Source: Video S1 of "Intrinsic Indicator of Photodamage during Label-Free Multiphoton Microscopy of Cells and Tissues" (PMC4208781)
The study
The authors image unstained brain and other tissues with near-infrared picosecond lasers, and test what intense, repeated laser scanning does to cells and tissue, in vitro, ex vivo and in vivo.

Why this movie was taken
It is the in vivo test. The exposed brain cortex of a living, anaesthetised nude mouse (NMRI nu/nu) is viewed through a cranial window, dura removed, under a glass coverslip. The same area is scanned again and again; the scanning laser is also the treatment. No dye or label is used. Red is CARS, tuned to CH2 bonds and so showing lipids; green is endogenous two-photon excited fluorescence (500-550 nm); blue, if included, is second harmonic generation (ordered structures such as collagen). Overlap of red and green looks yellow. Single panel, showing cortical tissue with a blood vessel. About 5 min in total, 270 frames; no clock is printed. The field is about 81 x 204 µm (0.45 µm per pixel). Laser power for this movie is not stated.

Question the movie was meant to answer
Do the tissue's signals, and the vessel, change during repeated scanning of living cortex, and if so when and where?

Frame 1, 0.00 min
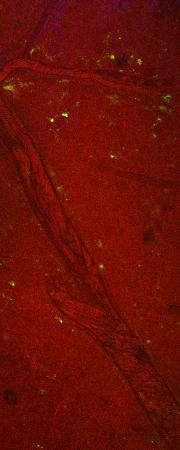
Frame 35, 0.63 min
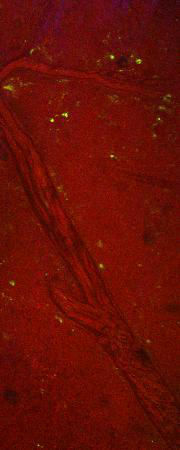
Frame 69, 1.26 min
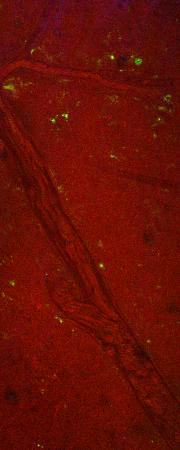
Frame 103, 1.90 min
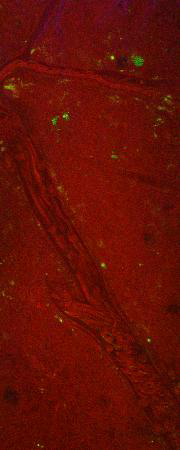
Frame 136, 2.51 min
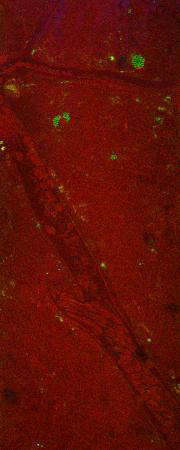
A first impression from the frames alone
A straight, dark, lipid-poor process about 35-40 µm long fades out by about 2.5 min. Seen: a thin dark band reaching the border, roughly parallel to the narrow upper vessel, is present from the start, is clear through about 2.0 min, is faint at 2.14-2.51 min and cannot be found later. The notes never mention it. Known: thick dendrites and plasma-filled capillaries are both lipid-poor and dark in CARS. Inference: a capillary may have closed, or a dendrite may have swollen, beaded or lost contrast. Its loss overlaps the second slowing in the main vessel, so damage to perfusion or neurites may extend beyond the two obvious bleeds.

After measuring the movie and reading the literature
A dark capillary fades during laser scanning
In one movie of scanned living mouse cortex, a single thin dark line that flickers as blood vessels do, and so is probably a capillary, loses its contrast and its flicker together between about 1.7 and 2.9 minutes, and the movie cannot tell whether it closed or slipped out of focus.

The test that would settle this finding, a z-stack or plasma dye, does not exist here, and the test that could be run did not show flow stopping before the band faded. So the fade is confirmed; closure is not.

The first reader saw one thin dark band at the right border that fades by about 2.5 min. Its CARS dip is 16-19% below the neuropil for 100 frames, 10% at frames 121-130, 6.6% at 151-160, then 4-5% to the end: nearly, not wholly, lost. Three of three dark cell bodies keep contrast over the fade, and the band does not broaden or return. Against a purely local change, fine texture alters over much of the upper field, and nearby granules are mixed, one halving.

What is it? Living blood makes a CARS image flicker as cells pass. In frames 1-80 the band flickers more than all of 2000 same-length lines in vessel-free tissue, though weakly in the first 20 frames. The flicker is shared along its length, and it appears as a thin line in a variance map, as known vessels do. A width near 3.3 µm fits. I infer a capillary; a dendrite is unlikely.

Did it close? Flicker and contrast fall together at about the rate that loss of visibility alone predicts. Small axial movement of damaged tissue could do this. Against simple slipping, no segment gains contrast.

Flicker was then followed in three thin vessels. The narrow upper vessel keeps it past frame 200. The band fades with it. The third, at top left, falls from 65.8 to 13.5 by frames 61-80, near the null, while its dark contrast rises from 10.6% to 14.9%. Loss of view cannot explain that: most likely red cells stopped entering. A little flicker persists at frames 101-140, so zero flow is not shown, and a spontaneous stall is not excluded. The main vessel still flows. Laser cause is untested: one animal, no unscanned field.

The paper reports none of this. Its caption says blood flow is visible until the final phase, which fits the main vessel; Fig 2C/D does not resolve the band. Video S2 is a dead section.

The nearest paper opened blocks capillaries optically; 12 of 82 trials without photosensitiser also blocked, and it warns that axial displacement can mimic lost flow. Another shows bleeding then constriction after irradiation. A microhaemorrhage alone does not crush nearby capillaries. What remains new is only the label-free, bystander setting: a modest new case of a known kind.

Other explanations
1. Micron-scale axial shift or swelling carries an oblique capillary out of focus, flow intact: about 40%. For: gradual; flicker falls with contrast as visibility loss predicts; band tapers as if dipping; texture decorrelates widely; some granules shift 1-2 px or dim. Against: dark bodies hold, no broadening, texture power not lastingly reduced, no segment gains contrast. Large bodies are weak controls for a 1-3 µm shift.
2. Photochemical or optical loss of CARS contrast around the band: about 15%. For: neuropil below the band drops from 114 to 98 by frames 161-180 and the paper reports CARS decline with damage. Against: a proportional drop keeps ratio contrast; dark bodies keep theirs.
3. Dendrite swelling or beading: about 5%. Against: flicker along the band; no beads.
4. Compression, display or splice artefact: about 1%. Block edges are visible, but the time course is smooth and specific.
5. For the second vessel: a spontaneous capillary stall under anaesthesia, or plasma-only flow, rather than laser injury. Not excluded; there is no unscanned field. Rivals can combine.

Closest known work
Nearest: PMC10581236 (opened). Capillaries blocked by multiphoton excitation of Rose Bengal; without it, FITC controls at similar power (~87 mW) still had 12 blockages in 82 trials, and bleeds were as common in both groups. It warns that two-photon sectioning cannot confirm that flow has ceased because axial displacement gives the same look (exactly the limit here), and shows one vessel stalled before the insult. Differs: injected dye, line scans on one capillary.
PMC11406265 (opened, passages): two-photon irradiation of single capillaries (~100-154 mW, 20-80 s) gives microbleeds then hyperacute constriction within 10 min. Differs: deliberate focal injury.
PMC3197572 (opened, passages): laser microhaemorrhage displaces tissue but does not crush nearby capillaries; their flow speed falls 20%. This speaks against compression by the bleeds.
PMC9687891 (opened, passages): label-free CARS of mouse cortical vessels; no stall in the passages read.
PMC4059650 (abstract only): label-free blood flow by third harmonic.
Left as new: only the setting, a label-free CARS movie in which one bystander thin vessel loses cell flicker under whole-field scanning. Seven searches; absence is not proof.

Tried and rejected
Global defocus as sole cause: dark bodies and some granules hold, but a micron-scale shift remains possible. Lateral drift: tile registration gives <0.5 px at the band through the fade; the late large shifts are failed registrations. Flow stopping before contrast loss in the band: tested and not shown. A first flow index with frame-wide flicker removed gave only a weak excess (band 2.16-2.52 against flank maximum 2.18-2.37), below the largest flank strip in one early window; it removes fluctuations shared along the band, so it was replaced by raw frame differences with a spatial null. A possible fourth thin flickering line at lower right passed the null in only 2 of 12 windows and was dropped. Late variance in the top-left vessel after frame 160 is confounded by haemorrhage.

